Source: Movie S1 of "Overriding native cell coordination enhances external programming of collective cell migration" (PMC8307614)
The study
The authors grow sheets of primary mouse skin keratinocytes in culture, vary the calcium in the medium to tune calcium-dependent cell-cell adhesion, and ask how a tissue's own collective behaviour interacts with an external migration cue, a direct-current electric field (electrotaxis).

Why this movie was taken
It is the baseline, with no electric field. Three separate monolayers are shown side by side, labelled by calcium concentration: left 1.0 mM (high, red label), middle 0.3 mM (medium, blue label), right 0.05 mM (low, green label). The tissues were patterned with stencils on fibronectin-coated plastic and cultured for 14 h in their calcium medium. Imaging is phase contrast in greyscale; there is no fluorescent marker, and the label colours only identify the condition. Frames are 10 min apart, with a printed clock running from 0 to 540 min. Scale bar 500 µm.

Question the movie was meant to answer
Without any external cue, how do the cells and the tissue edges look and move at each calcium level, and do the three conditions differ?

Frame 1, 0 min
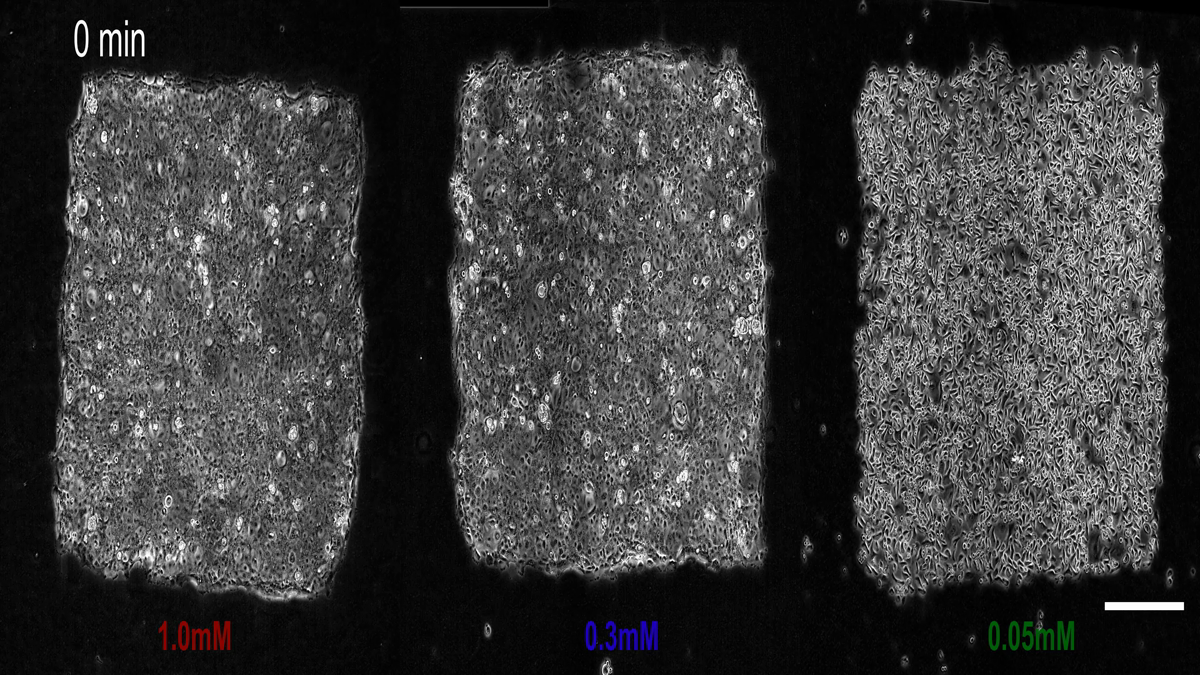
Each rectangle is a sheet of mouse skin keratinocytes whose neighbours hold together largely through E-cadherin. Its extracellular domains need bound calcium to stiffen and pair across the cell gap, and catenins link the paired cadherins to actin. Integrins grip the fibronectin below and provide traction. With the stencil gone, cells at the free edge can crawl outward, and strong junctions should let them pull on followers, while weak ones should leave each cell to steer itself. With no electric field, the movie probes that intrinsic behaviour. Calcium also promotes keratinocyte differentiation, so adhesion may not be the only variable.

After 14 h in their media, the sheets already differ. At 1.0 and 0.3 mM the cells have sealed into flat, continuous epithelia, so individual outlines give little phase halo; the scattered bright, rounded cells are probably dividing, dying or sitting on top of the layer. Both sheets have fairly continuous margins, and 0.3 mM looks much closer to 1.0 mM than to low calcium. At 0.05 mM the cells remain separate, narrow and often spindle-shaped, each with its own bright halo, with small gaps between them and single cells jutting from a ragged edge. This fits poorly assembled junctions, although cells are still densely packed. Motion cannot yet be judged.

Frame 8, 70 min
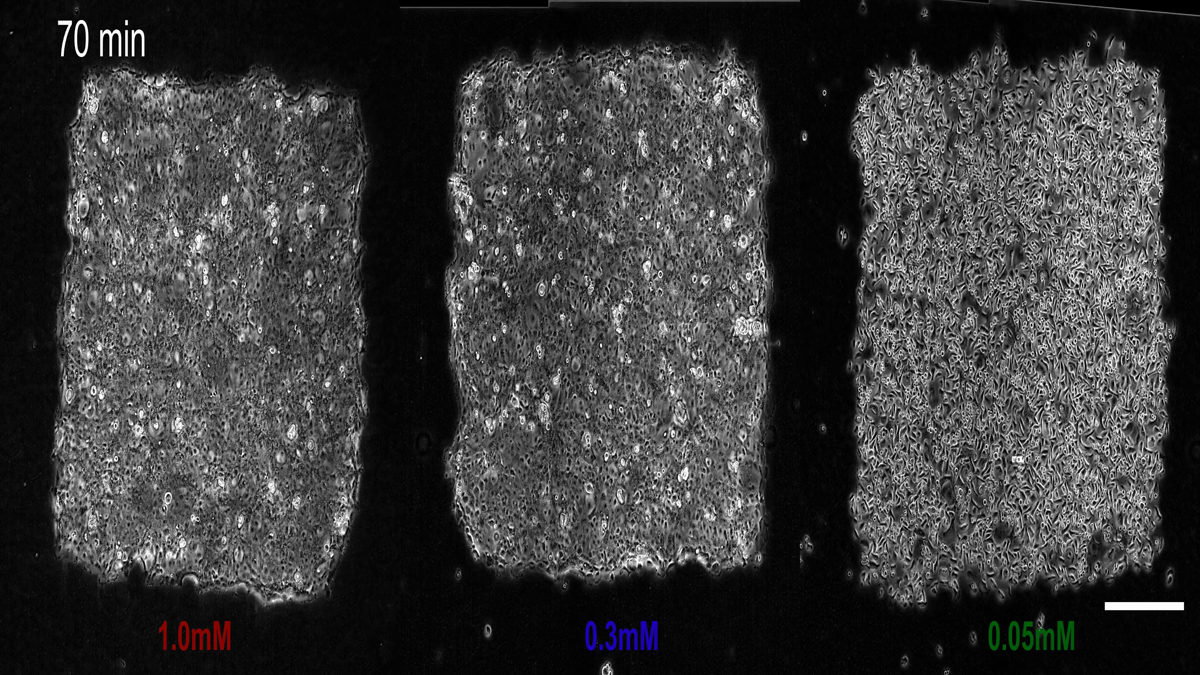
The low-calcium cells are exchanging neighbours while their sheet as a whole stays almost in place. At 0.05 mM much of the cell pattern is already replaced within 10 min, little of it survives 70 min, and new clefts open in the middle. Cells with few cadherin bonds can slide past one another, each probably driven by its own actin protrusions and integrin traction. Because neighbouring headings appear uncoordinated, most of this motion should cancel out, and the margin stays ragged with local advances of no more than a cell or two. The grey patch near the lower right corner shifts but persists, and an oval, nucleus-like body shows in it at 30 to 50 min, so it probably holds large, flat cells, not bare substrate.

At 1.0 and 0.3 mM the sheets keep their internal pattern, and most bright, rounded cells or clusters stay within about a cell width, as expected if junctions keep neighbours together. Their margins shift only slightly, with a small bulge forming on the upper edge at 1.0 mM. This may be an early leading group, but one bulge is weak evidence. The two sheets do not yet clearly differ in motion.

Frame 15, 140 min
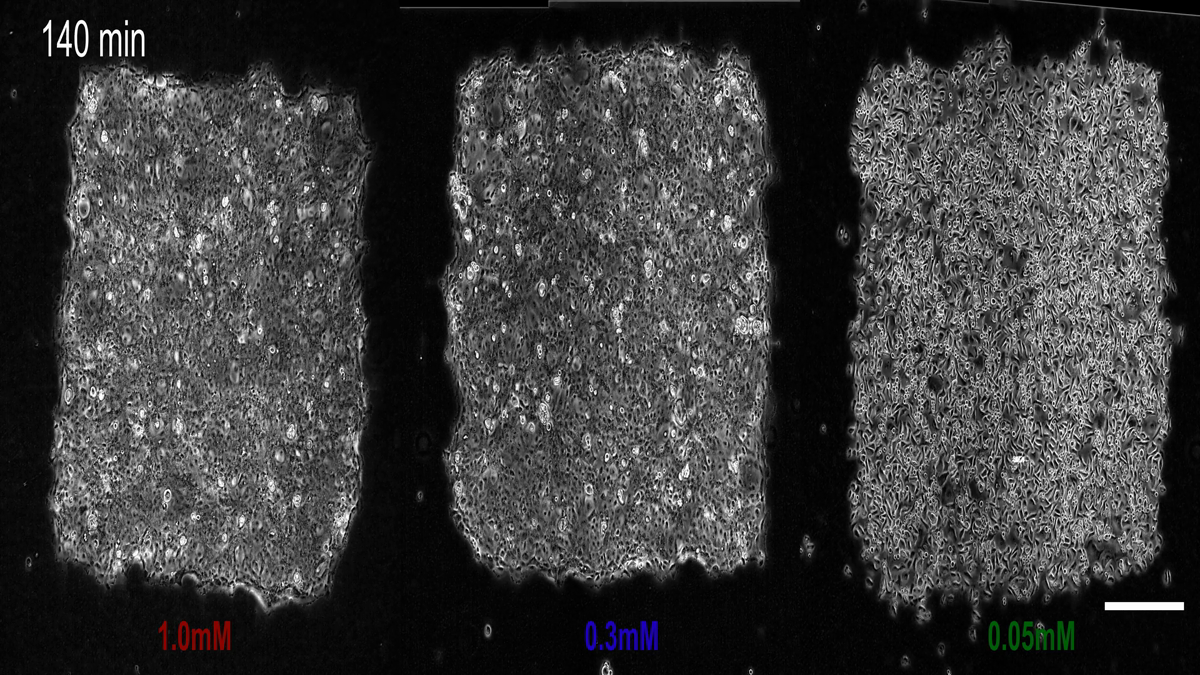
The low-calcium cells keep trading neighbours, and the sheet is now loosening outward at its lower and left margins. At 0.05 mM the long clefts in the middle have largely closed, while more compact dark patches have appeared in the lower half within tens of minutes. Cells push out separately along the lower margin, which moves about 40 µm in this interval, and along the left side, which gains about 25 µm, but the edge is uneven and does not advance as a coherent front. This supports weakly coupled cells that each crawl on their own heading and spread where space is free. Some of the patches may be very flat, spread cells, which phase contrast cannot firmly separate from bare substrate here.

At 1.0 and 0.3 mM, bright cells and clusters still mostly keep their relative places, so the junctions probably limit neighbour exchange. The upper bulge at 1.0 mM has persisted and inched outward, and a point on the lower edge has advanced by about 20 µm. That strengthens the case for local leading groups, though their followers cannot be resolved. The 0.3 mM margin creeps outward by about 10 µm or less on each side, and the two sheets still do not clearly differ.

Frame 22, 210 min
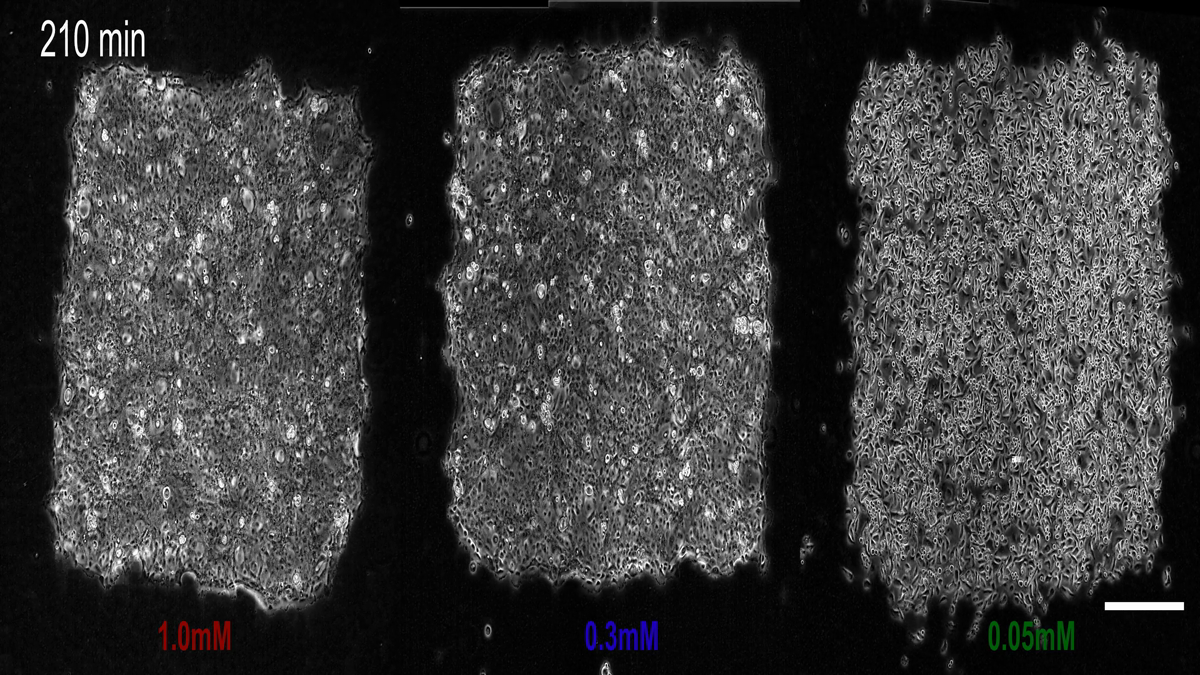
The low-calcium cells are beginning to disperse from the edge one by one, while those inside keep reshuffling. Along the lower margin at 0.05 mM, several cells have moved farther out, and some now stand apart from the sheet. Both sides also widen, each by about 15 µm, much as the upper margin does, so the loosening is not confined to one end. Weak cadherin coupling would let an outward-heading cell leave without pulling on its neighbours. Random crawling into free space could produce this net loss, perhaps helped by cells turning away from crowded contacts. Inside, dark patches in the lower half shift and fill while others appear. A bright particle stays fixed among them, so stage drift cannot explain the reshuffling.

At 1.0 mM, the upper bulge advances slightly and narrows while the margin beside it lags, consistent with local protrusion held back by cohesive neighbours. At 0.3 mM, small fingers persist on the upper edge and the margin creeps outward by about 10 µm, close to the rate at 1.0 mM. Both interiors mostly keep their bright cells in place, so I still see no clear difference in motion between these two sheets.

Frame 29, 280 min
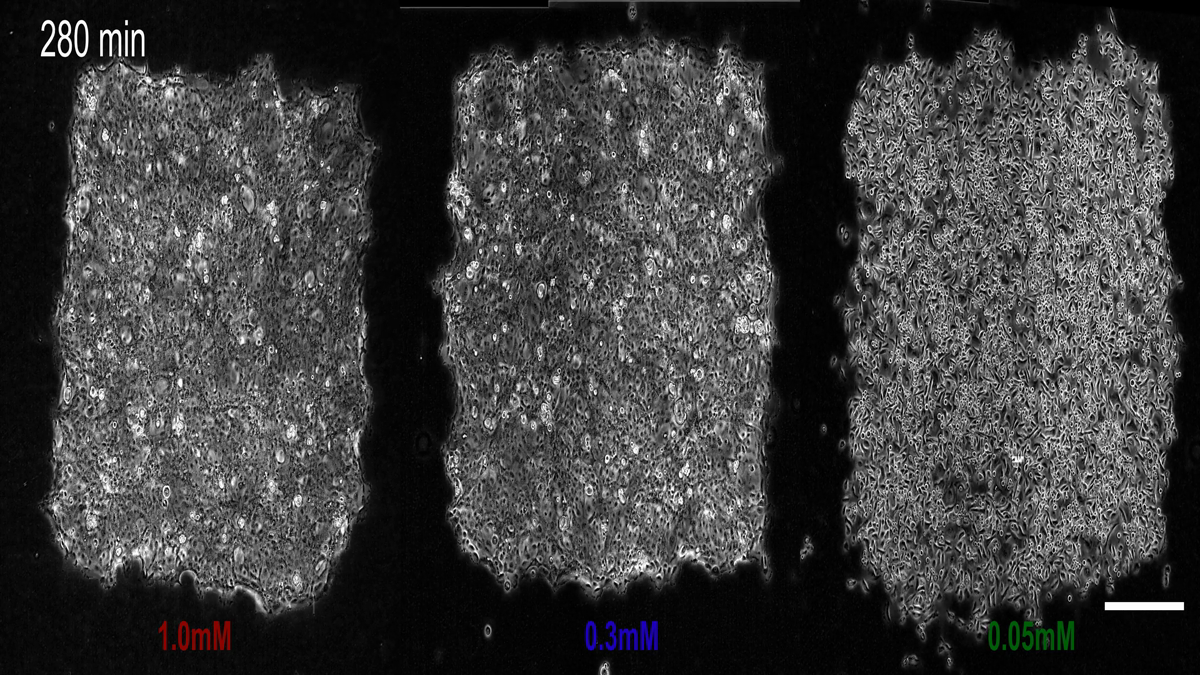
The low-calcium sheet is spreading through the independent movement of its cells, most strongly at the lower margin. At 0.05 mM much of the cell arrangement is remade from one 10-min frame to the next. The lower margin extends by about 40 µm as cells fill the spaces between earlier stragglers. The left side gains about 25 µm and the right about 15 µm, while the mound near the middle of the upper margin grows. No shared direction is visible inside, so this looks like scattering from a crowded patch, not a migrating front. Dispersal is not a steady stream: some cells below the sheet change places, but some bodies lying beside it barely shift. They could be attached, slow cells or dead ones.

One dark patch in the lower half persists through this interval, and an oval body stays visible in its left part. A few large, flat, slow cells could hold that place, though lasting local thinning is also possible.

At 1.0 and 0.3 mM, the interior bright cells still mostly hold position. Small points now push out along the side margins of both sheets, while the older upper bulge at 1.0 mM barely advances. Local protrusions are probably restrained by junctions to slower neighbours. The two sheets remain alike.

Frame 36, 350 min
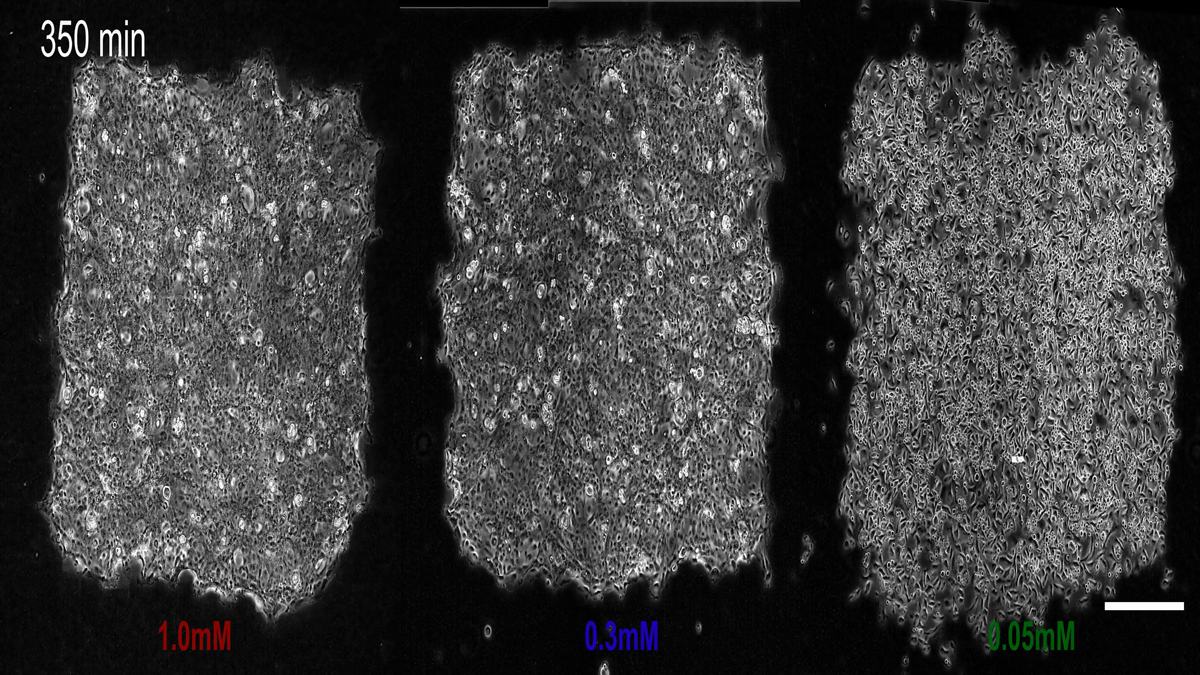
The low-calcium cells are spreading outward in local crowds at the upper margin, while most of the edge moves less than before. At 0.05 mM the middle mound pushes out by several tens of micrometres, and a second projection near the upper right corner, already present earlier, thickens with more cells. The left side pauses and the right gains about 15 µm. A dark, sparse-looking area becomes clearer just inside the mound. Cells leaving this area may have fed the crowd, but I cannot trace them, and flattened cells could look the same. Weakly joined cells can pile up this way by chance or brief contact, so a projection need not mean a leader pulling followers. The lasting dark patch in the lower half shrinks and changes shape, which argues against a fixed group of immobile cells.

At 1.0 mM, a point on the lower edge sharpens between scalloped stretches and moves out by about 30 µm, while the older upper bulge stalls. Contractile actin along the scallops could restrain the edge, though phase contrast cannot show it. The 0.3 mM margin is scalloped too and creeps outward by about 5 to 15 µm, similar to most of the 1.0 mM edge. Bright cells in both interiors keep their places.

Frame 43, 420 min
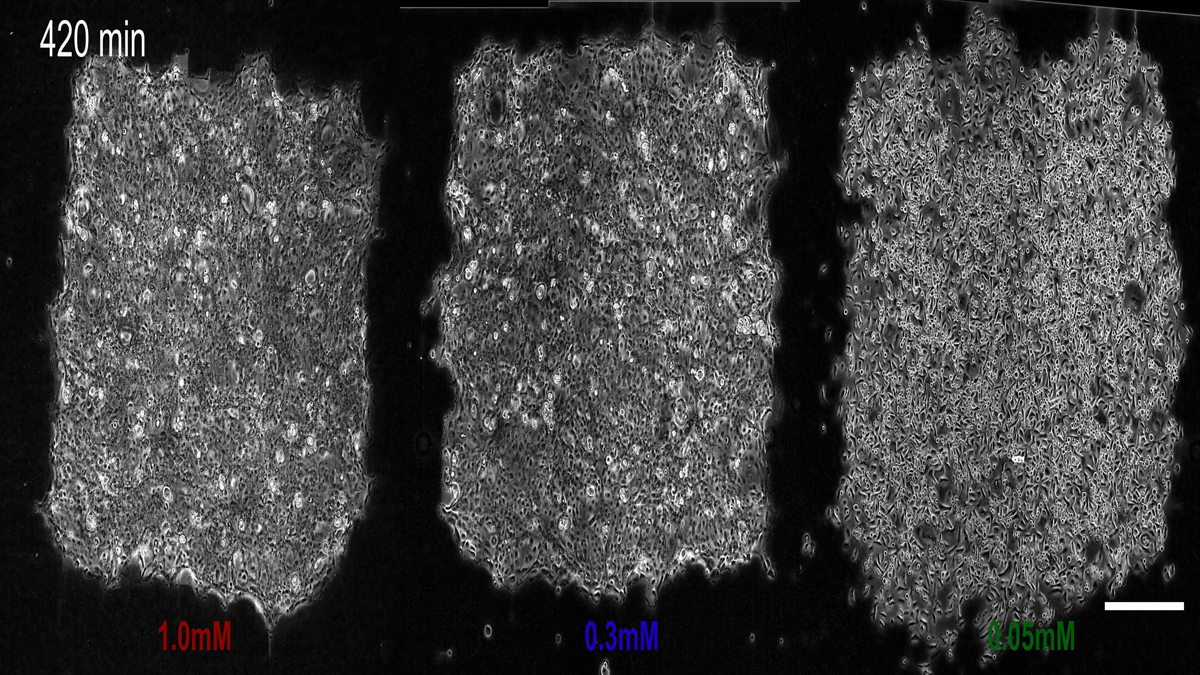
The low-calcium sheet keeps loosening, and it appears to contain at least two kinds of cell behaviour. At 0.05 mM the narrow cells rearrange between frames, but one dark patch near the right margin holds its place, where it could be made out from the start, and rounds up around a grainy centre. It looks like a large, flat, slow cell, possibly a differentiating or multinucleate keratinocyte, which supports the view that some dark patches are spread cells and not bare substrate. The middle mound at the upper margin pushes out farther, by roughly 50 µm, while the projection near the right corner gains little; straight streaks above it at 420 min are an image artefact, not cell processes. The left side spreads by about 20 to 25 µm.

At 1.0 mM, the point on the lower edge advances by nearly 50 µm between scalloped arcs, far more than the margin beside it, and small angular protrusions stand on the upper edge. Leading cells are probably pulling against junctions that hold their neighbours. At 0.3 mM, the left margin bulges slightly beside a notch. Both interiors keep their bright cells in place, so the edges move more than the bulk.

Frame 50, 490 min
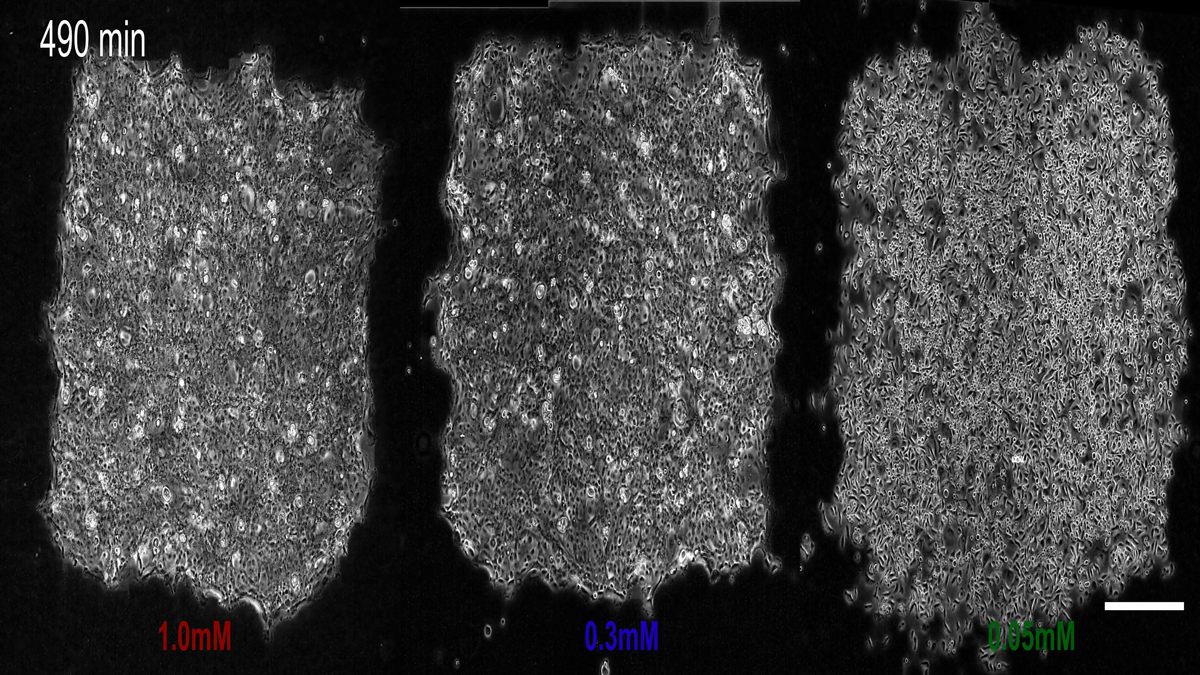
The low-calcium sheet is loosening most along its left side in this interval. At 0.05 mM, cells fill much of the notch high on the left margin, some looking large and flat, while more cells stand outside the lower left flank. That side gains almost 30 µm, and the right margin less than 10 µm. Weakly coupled cells can enter free space wherever they meet it, so different parts of the edge advance at different times. Narrow cells keep reshuffling, and the patches beside the fixed particle last for much of the interval before partly filling. The dark patch near the right margin stays put but narrows, still consistent with a slow, spread cell.

At 1.0 mM, the point on the lower edge holds its ground and edges out by only another 10 to 15 µm, so its earlier advance has slowed. Cohesive neighbours may be holding it back, or its leading cells may have lost some grip. Small points change along the 0.3 mM margin while it creeps outward by about 10 µm, and both interiors keep most bright cells in place.

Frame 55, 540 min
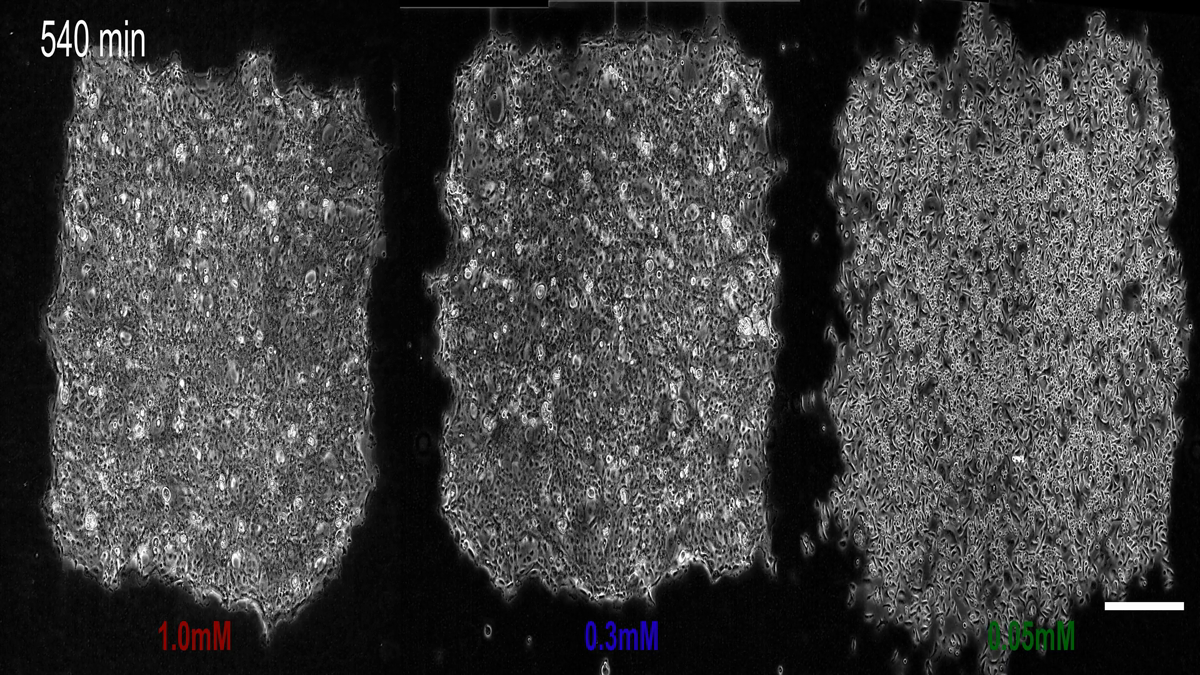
The low-calcium cells end the movie as they have behaved throughout, individually motile within a sheet that has spread in all directions without migrating one way as a unit. At 0.05 mM the narrow cells again change neighbours, and the small dark patches beside the fixed particle largely fill. The patch near the right margin keeps its place but darkens, still consistent with a slow, flat cell, though thinning remains possible. A small knot of cells draws out from the projection near the upper right corner, making it narrower, while the lower left flank stays broken into loose cells and gaps.

At 1.0 and 0.3 mM, most bright cells hold position and the margins change mainly in small points. The point on the lower edge at 1.0 mM moves out again by 15 to 20 µm and still leads its margin, though it remains a short wedge. Without a field, calcium mainly separates a fluid, loosely joined population, now covering almost a quarter more area than at the start, from two cohesive sheets that have each gained about a tenth. That fits cadherin coupling as the main difference, but calcium-driven differentiation could contribute. Subtler differences between 1.0 and 0.3 mM would need cell tracking or adhesion markers.

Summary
Keratinocytes crawl by gripping fibronectin through integrins, while calcium-dependent cadherin junctions decide how far each cell's movement constrains its neighbours'. By 0 min, 1.0 and 0.3 mM calcium had given sealed, flat epithelia, and 0.05 mM a dense crowd of separate, narrow cells. The low-calcium cells changed neighbours throughout, losing most of their local pattern within tens of minutes. They loosened outward on every side: cells stood beyond the lower margin by 210 min, a mound pushed out from the upper margin from about 280 to 420 min, and the left flank broke up by 490 min. In both cohesive sheets, the bright interior cells that could be followed moved little more than about a cell width in 9 h. At 1.0 mM, an upper bulge formed and stalled, while a point on the lower edge kept advancing, most clearly between 350 and 420 min.

By 540 min the low-calcium sheet covered about 24% more area, and the 1.0 and 0.3 mM sheets about 12% more each. The display is stretched vertically by roughly 1.5 times, so vertical distances are approximate, and straight streaks above or below some edges at single time points (for example 420 min) are artefacts.

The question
The movie answers this largely. Low calcium clearly differs from the other two: its cells are already separate and spindle-shaped at 0 min, and they reshuffle and scatter at a ragged edge to 540 min. The 1.0 and 0.3 mM sheets stay continuous, with stable interiors and margins that creep out by some 5 to 10 µm per hour. All three spread without a field, and none migrates in one direction as a unit.

The movie does not separate 1.0 from 0.3 mM: they gain the same area, and scalloping is at least as strong at 0.3 mM. It shows one tissue per condition and has no adhesion marker. In the field-free first hour of a companion movie (S2), the low-calcium cells again reshuffle fastest, and 0.3 mM is somewhat more mobile than 1.0 mM. In another (S6), 0.3 mM sheets given the E-cadherin-blocking antibody DECMA-1 have separate cells and reshuffle like low-calcium ones before the field starts. That supports cadherin adhesion as a cause, though calcium-driven differentiation could still contribute.

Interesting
1. Large, flat or oval cells seem to occur in more than one condition, for example near the right margin at 0.05 mM, holding one place from 0 to 540 min, and high on the left at 0.3 mM. They could be differentiating or multinucleate cells that act as slow obstacles while narrow cells flow past. I am moderately sure of the structures but unsure of their identity. Nuclear and membrane labels with keratin 10 staining would test this.

2. The low-calcium sheet spreads unevenly: about 150 µm on the left and 90 µm on the right, and roughly 180 µm below and 100 µm above. Once the stretch is allowed for, its ends do not clearly outpace its sides. Local density or uneven fibronectin could bias dispersal. My confidence is moderate to low with one tissue. Rotated stencils, replicates and single-cell tracking would help.

3. At 1.0 mM, the lower margin forms concave arcs beside a point that moves roughly 0.15 to 0.2 mm in 9 h, about three times as far as its margin. Contractile actin cables might hold the arcs while leading cells pull at the point. In other epithelia, followers pulling on a future leader can break the margin's actin cable (PMC6110746). The shape is clear, but the mechanism here is a guess. Live actin and myosin imaging, laser cuts along the arcs and mild myosin inhibition could test it.

